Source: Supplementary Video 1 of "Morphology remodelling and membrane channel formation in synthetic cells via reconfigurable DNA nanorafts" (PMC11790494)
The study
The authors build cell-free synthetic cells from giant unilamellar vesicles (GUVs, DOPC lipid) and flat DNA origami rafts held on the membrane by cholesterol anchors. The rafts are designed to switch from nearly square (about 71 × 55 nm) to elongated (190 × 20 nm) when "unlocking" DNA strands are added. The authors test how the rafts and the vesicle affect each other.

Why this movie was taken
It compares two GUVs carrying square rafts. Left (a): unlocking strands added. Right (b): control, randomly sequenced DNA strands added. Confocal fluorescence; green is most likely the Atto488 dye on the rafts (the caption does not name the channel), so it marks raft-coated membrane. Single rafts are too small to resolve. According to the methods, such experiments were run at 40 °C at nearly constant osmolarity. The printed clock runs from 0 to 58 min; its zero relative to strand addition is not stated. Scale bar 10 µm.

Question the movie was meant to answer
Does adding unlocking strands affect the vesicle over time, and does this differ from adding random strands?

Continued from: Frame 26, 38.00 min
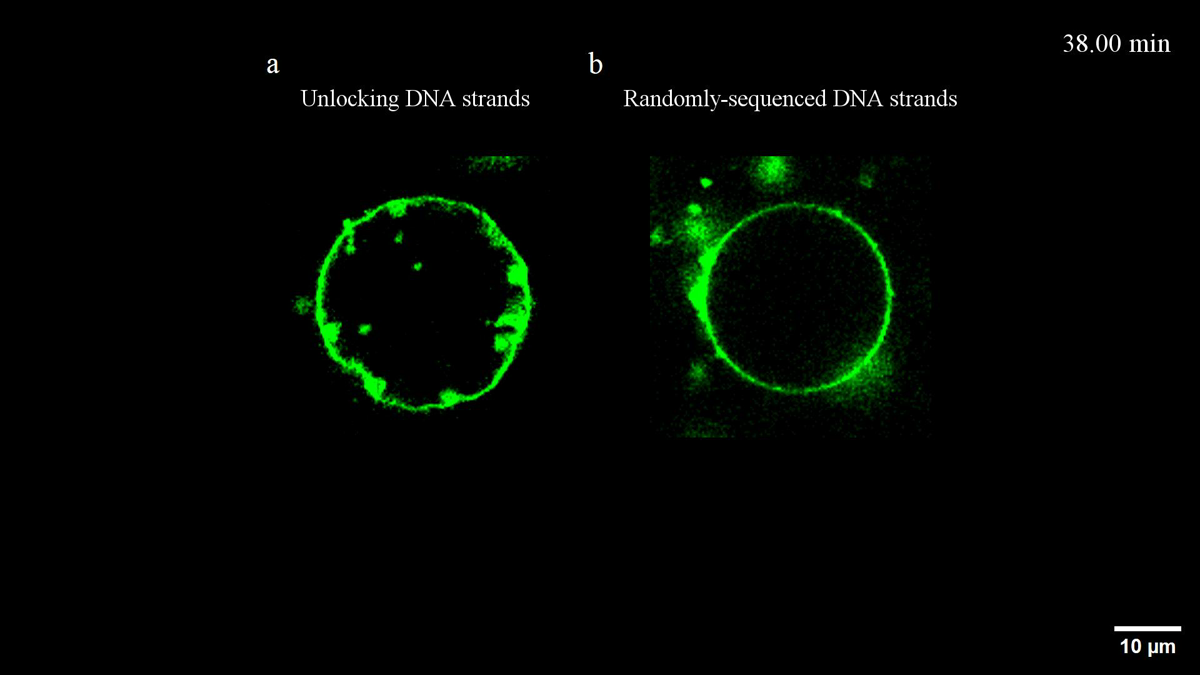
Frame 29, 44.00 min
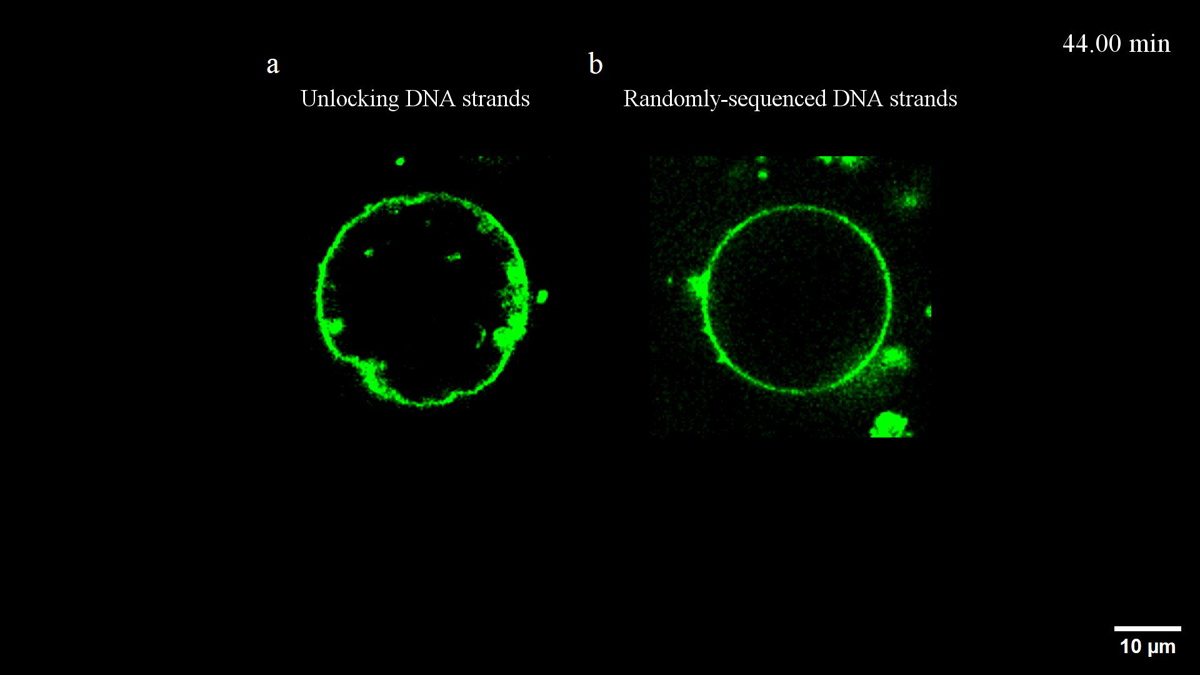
The vesicle given unlocking strands begins to lose buds that had seemed fixed, while its folds elsewhere persist. The 40 and 42 min views are new images and still carry the top, bottom and flank buds at their earlier angles, so those buds outlasted the repeated stretch. By 44 min the top and bottom buds are gone from the section, leaving only shallow inward dents at their sites. They may have flattened back into the membrane, pinched off or left the plane; no new lumenal body clearly accounts for them. Meanwhile the buds facing the control merge into a thicker band.

On the opposite flank, a raft-bright body about 2 µm wide sits outside the membrane at 40 min, where the contour steps inward beside the lower bud. It is gone by 42 min, while the step stays sharp. It could be passing material or an outward fold crossing the section. Because width stays between 31 and 32 µm, local redistribution of folded membrane fits better than general recovery. Pinning by a jammed raft coat, if it exists, is therefore incomplete.

The control remains smooth and about 28 µm across. Its adhering plaque shrinks to a tag about 3 µm wide, probably by partial detachment or movement out of section, and passing aggregates leave no fold.

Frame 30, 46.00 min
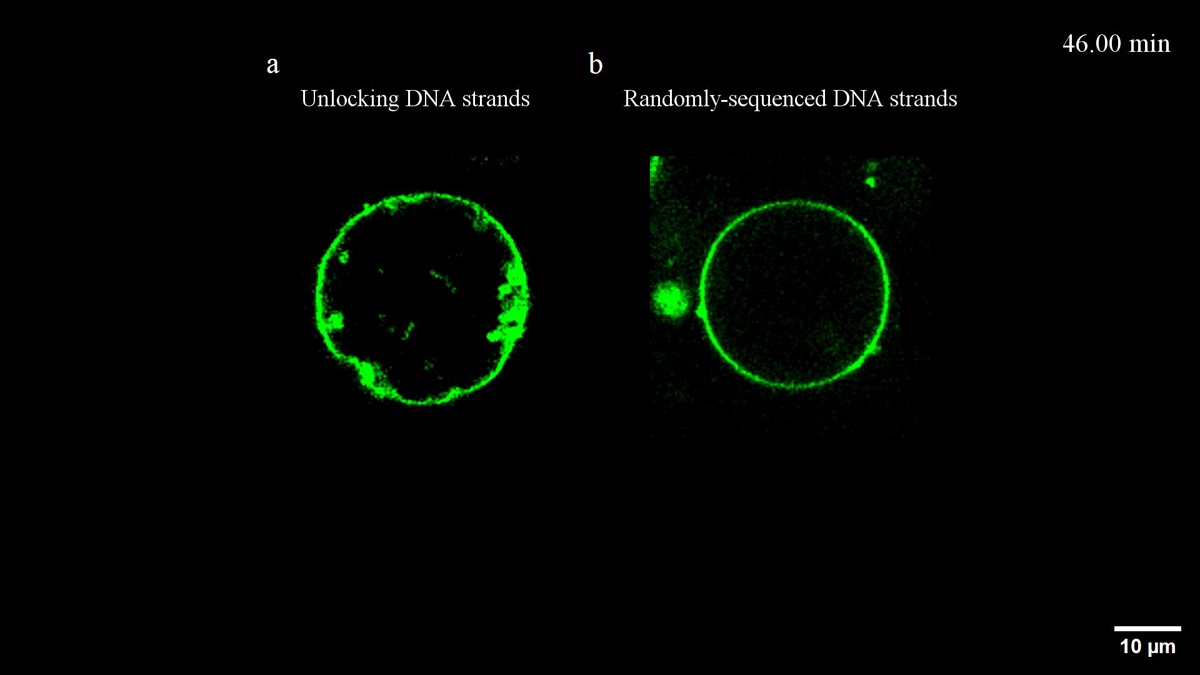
The vesicle given unlocking strands keeps remodelling its folds, with little overall recovery. The top and bottom buds stay absent for a second time point while shallow dents remain at their sites, so their loss is more than a momentary flicker, though a lasting tilt out of section is possible. On the flank facing the control, the thick band separates into several blunt inward projections; on the opposite flank, the lower bud and inward step persist and a small new body appears just inside the membrane above them. Thin, broken lumenal strands up to about 4 to 5 µm long could be tubules, fold edges crossing the plane, or moving vesicles smeared during scanning. The width holds near 31 µm, so elongated rafts probably keep membrane folded while individual folds exchange area.

The control cannot be followed at this time, because its 46 min picture is identical to the one at 2 min. The round body beside it and the near-absence of its tag are therefore the early scene returning, not released material. The last independent control view, at 44 min, was smooth, round and about 28 µm across.

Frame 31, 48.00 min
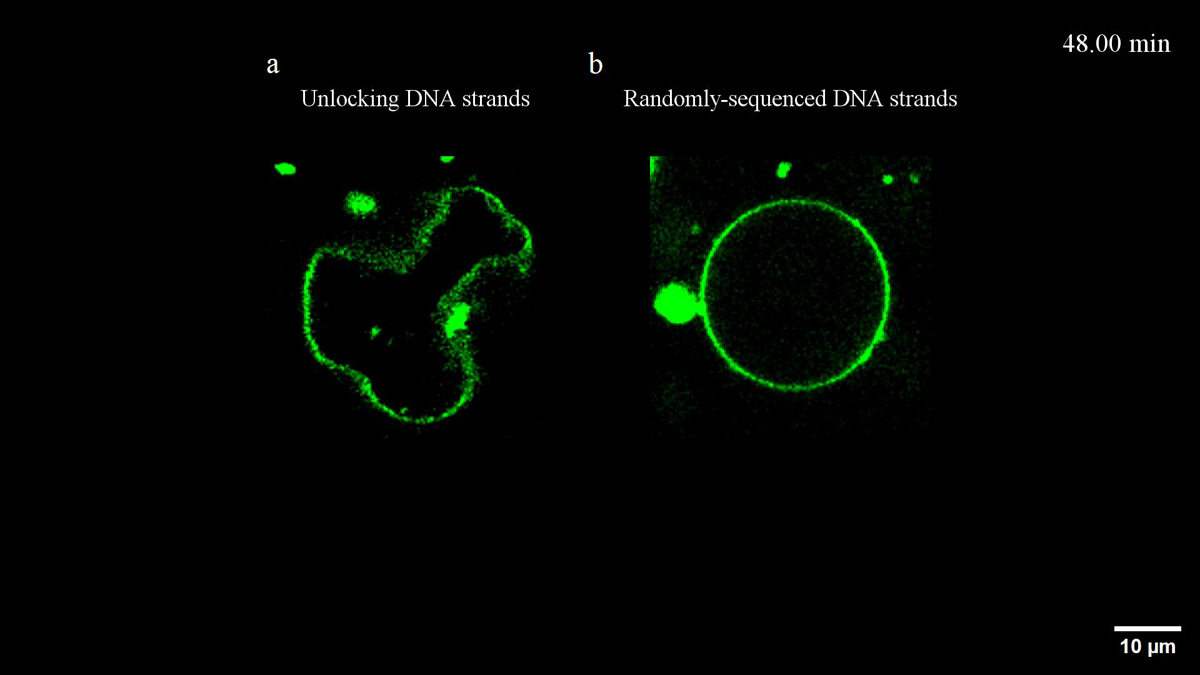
The vesicle given unlocking strands abruptly changes from a round body with small inward folds to a three-lobed shape. Two opposing flanks cave in, leaving a waist with about 6 to 7 µm of clear lumen between one lobe and the rest. The clear lumen in the section shrinks by about 20% although the longest span grows to about 36 µm and the contour becomes roughly 20% longer than the former circle, so the lumen has probably lost volume, or moved some out of plane.

Most small buds vanish as the lobes appear, suggesting that folded membrane opened into the outline. One bright clump remains in the deepest concavity, on the flank that carried the thick folded band, and the kink at the former lower bud falls at almost exactly the same place, which argues against a substituted vesicle. The coat is dimmer and blurred along the concave flanks, as expected where membrane slopes through the section. Aligned rafts could favour such large-scale bending, but water loss through osmosis or transient pores could supply the slack. Stable pinning by a jammed coat now looks unlikely.

No control was recorded for this step: the picture beside it is the 4 min control image again. Whether a vesicle with random strands would stay round at this time is therefore untested here.

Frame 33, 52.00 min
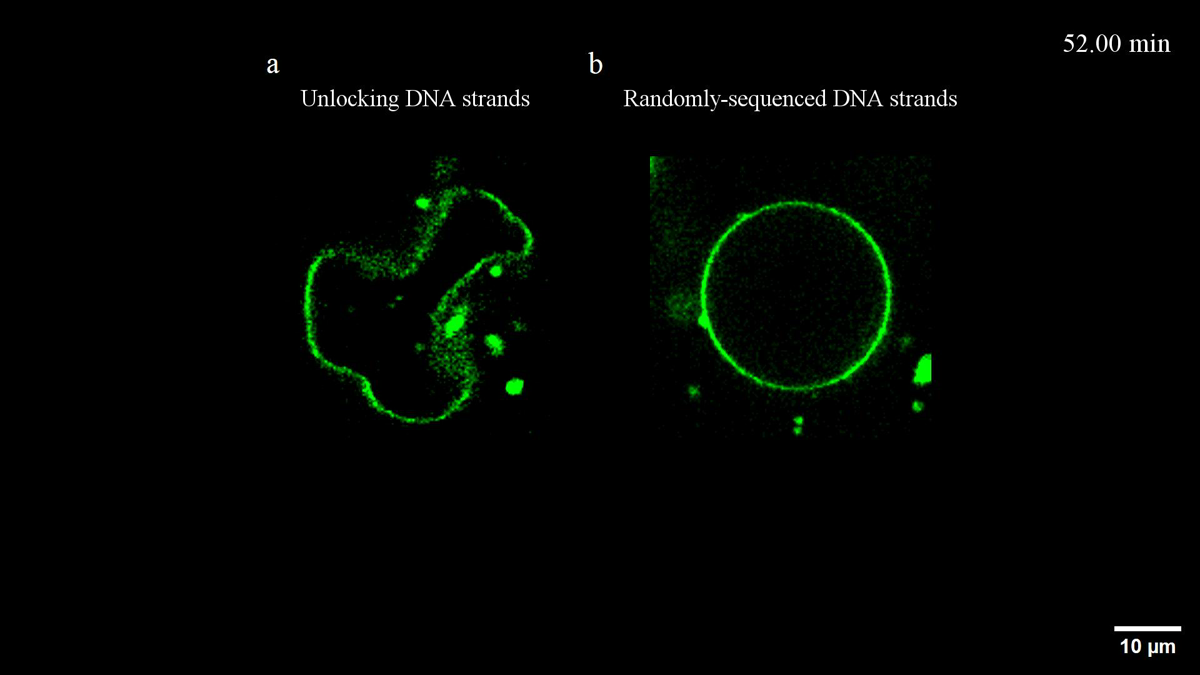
The vesicle given unlocking strands keeps its three-lobed plan while the deflated shape still tightens slowly. The lobe tips and the lower-flank kink stay put for 4 min after the abrupt collapse, but the clear lumen in the section falls by a further 8% or so and the waist narrows from about 6 to 7 µm to between 5 and 6 µm. Continued water loss would do this, as would slow sinking or tilt of the neck through the section. The slack membrane neither relaxes toward a sphere nor visibly returns to small buds. A bare, floppy DOPC bilayer would normally flicker within seconds, so a stiff coat of elongated rafts may be damping it. However, theory predicts multilobed shapes for raft-free vesicles whose internal pressure is below the external one (PMC10690299), so persistence alone does not prove raft control.

Local remodelling continues in the deepest concavity, where the clump shrinks and the diffuse coat below it widens from about 4 to 6 µm. The fold is probably opening or tilting through the section. Particles gathering outside leave no visible dents.

The control pictures at 50 and 52 min repeat those at 6 and 8 min, so they say nothing about a control vesicle at this stage.

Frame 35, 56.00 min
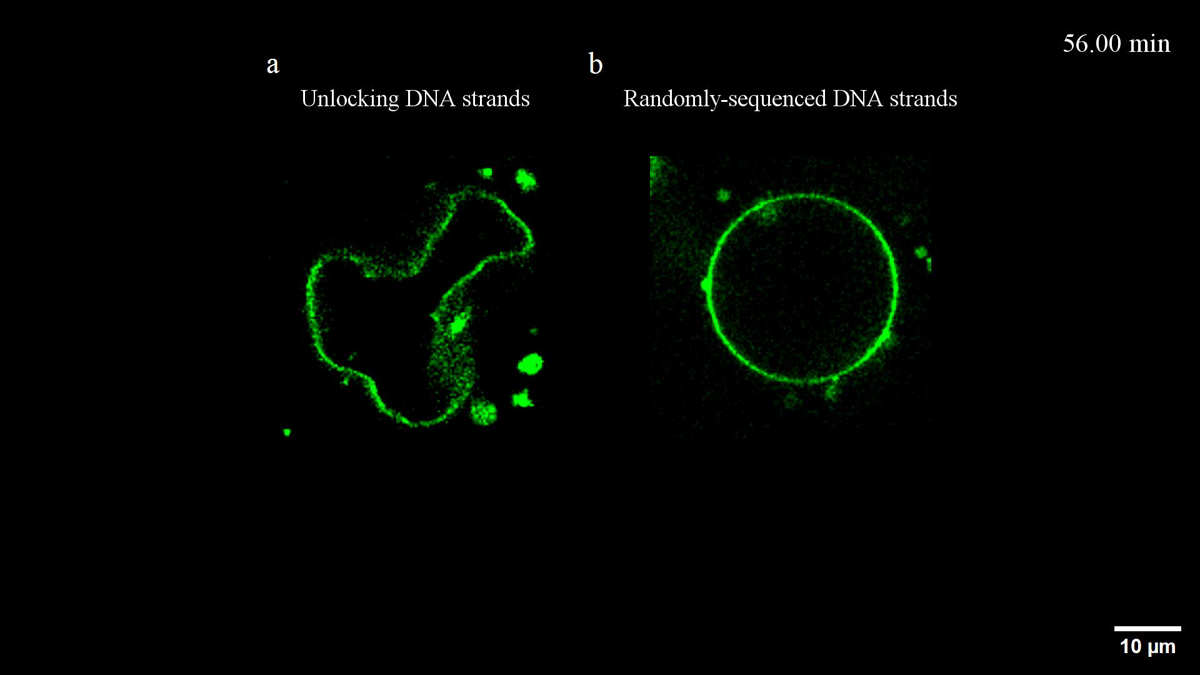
The vesicle given unlocking strands is holding its lobed plan rather than recovering, and the concave flanks keep creeping inward. The lobe tips and the lower-flank kink have stayed nearly in place for 8 min after the collapse, while the clear lumen in the section is now about 15% smaller than at 48 min. Most of the change is on the broad concave flank opposite the clump, which presses the waist narrower. A slow further loss of volume is the simplest reading, though a sloping membrane drifting through one plane could mimic it. Small lumenal bodies increase at 54 min and mostly leave the section by 56 min, so the contents still move. A stiff, ordered coat of elongated rafts could hold the lobes, but a low-volume shape of bare membrane could look the same. In the deepest concavity the clump shrinks slightly and the diffuse sloping coat persists. A rounded body about 4 µm wide comes against the lower lobe by 56 min without denting it; it probably drifted in.

The control pictures at 54 and 56 min are those of 10 and 12 min again, so their shifting attachments are early events and give no comparison with the lobed vesicle.

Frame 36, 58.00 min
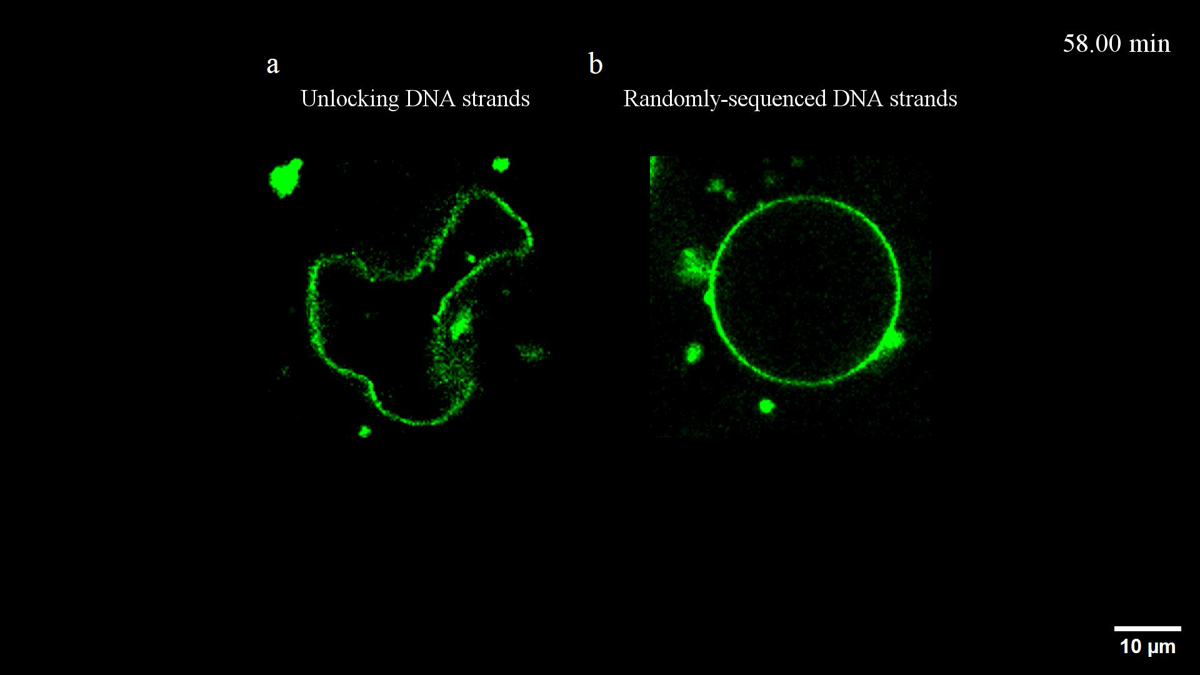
The vesicle given unlocking strands ends the movie still lobed and slightly more deflated in section. The lobe tips, the lower-flank kink and the deep concavity with its clump keep their places, but over 10 min the waist has narrowed from about 6 to 7 µm of clear lumen to between 3.5 and 5 µm, and the lumenal section has lost nearly another fifth. The collapse was therefore followed by slow tightening rather than by a frozen shape, unless the neck has tilted through the plane. A body about 1 µm wide appears inside the narrow upper lobe, close to the membrane, and could be a mobile lumenal vesicle or a fold tip entering the section. The rounded body beside the lower lobe leaves without a dent, as expected for loose contact.

The control picture is the 14 min one again; the last independent view of the control was at 44 min, when it was still smooth and round.

Overall, only unlocking strands were followed by deformation while both vesicles were being recorded: inward folding by 22 min, with the control round to 44 min. The lobed collapse by 48 min has no simultaneous control. Raft elongation probably drove the first step. Volume loss probably contributed to the second. Raft shape was never resolved, and with one vesicle per condition, an osmotic difference remains possible.

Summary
Each synthetic cell is a fluid DOPC vesicle coated with cholesterol-anchored DNA rafts, whose probable Atto488 signal traces the membrane. Unlocking strands are designed to elongate the rafts; single rafts are unresolved, so the movie shows only the vesicle's response. From 0 to 20 min both vesicles stay smooth and round, apart from sticky material on their outer faces.

By 22 min the vesicle given unlocking strands folds inward on several flanks. Its outline stays 31 to 32 µm across while coated buds and folds persist and rearrange. Some buds leave the section by 44 min, and by 48 min the vesicle has collapsed into three lobes, with about 20% less clear lumen in the section. The lobes last to 58 min, while the waist narrows from about 6 to 7 µm to between 3.5 and 5 µm and the lumenal section shrinks by nearly another fifth. Crowded, elongated rafts probably bend the membrane inward, and lost lumen volume probably supplies slack for the lobes. The control stays round, about 28 to 29 µm across, to 44 min, while large aggregates attach and leave without visibly bending it; its later pictures repeat those of 2 to 14 min.

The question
Partly. At 20 min both vesicles are round; from 22 to 44 min only the one given unlocking strands carries inward folds. That difference fits sequence-specific raft switching, since added DNA and adhering aggregates alone did not deform the control. The lobed collapse at 48 min has no control, because the control pictures from 46 to 58 min are identical to those from 2 to 14 min. The unlocking vesicle at 34, 36 and 38 min is likewise its 28, 30 and 32 min images shifted, so timing within the folded phase is less secure, although new views at 40 and 42 min keep the main buds. There is one vesicle per condition, raft shape is unseen, the time of strand addition is unknown, and an osmotic difference could contribute. Companion movies of other vesicles support the raft explanation: a reconstruction shows a vesicle with elongated rafts dented all over in three dimensions beside a smooth one with square rafts, and a crumpled vesicle becomes round by about 42 min in locking strands while one given random strands stays irregular.

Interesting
1. Folding appears within one 2 min interval after 20 quiet minutes. Membrane tension may hold until enough rafts elongate, giving a buckling threshold, but late strand arrival would look similar, and raft-free vesicles also bud inward under hyperosmotic stress (PMC10859933). Moderate to low confidence. Test: record strand addition, report raft switching by FRET, and vary raft density and vesicle tension.

2. Small inward folds give way to large lobes between 46 and 48 min. Stored membrane may open into the outline as the lumen loses volume, perhaps through transient pores; the continuing fall in lumenal section fits this, but one plane cannot measure volume. I am confident of the shape change, less so of its cause. Test: fast 3D imaging to measure area and volume, with lumenal dyes of several sizes, an osmotic series on raft-free vesicles, and a control followed for the full hour.

3. The lobes keep their plan for 10 min while the waist tightens. An ordered raft coat may stiffen the membrane, or this may simply be a low-volume shape that is still deflating. Low confidence. Test: photobleaching recovery, polarization imaging of raft alignment, flicker analysis, and locking strands added to this lobed stage.

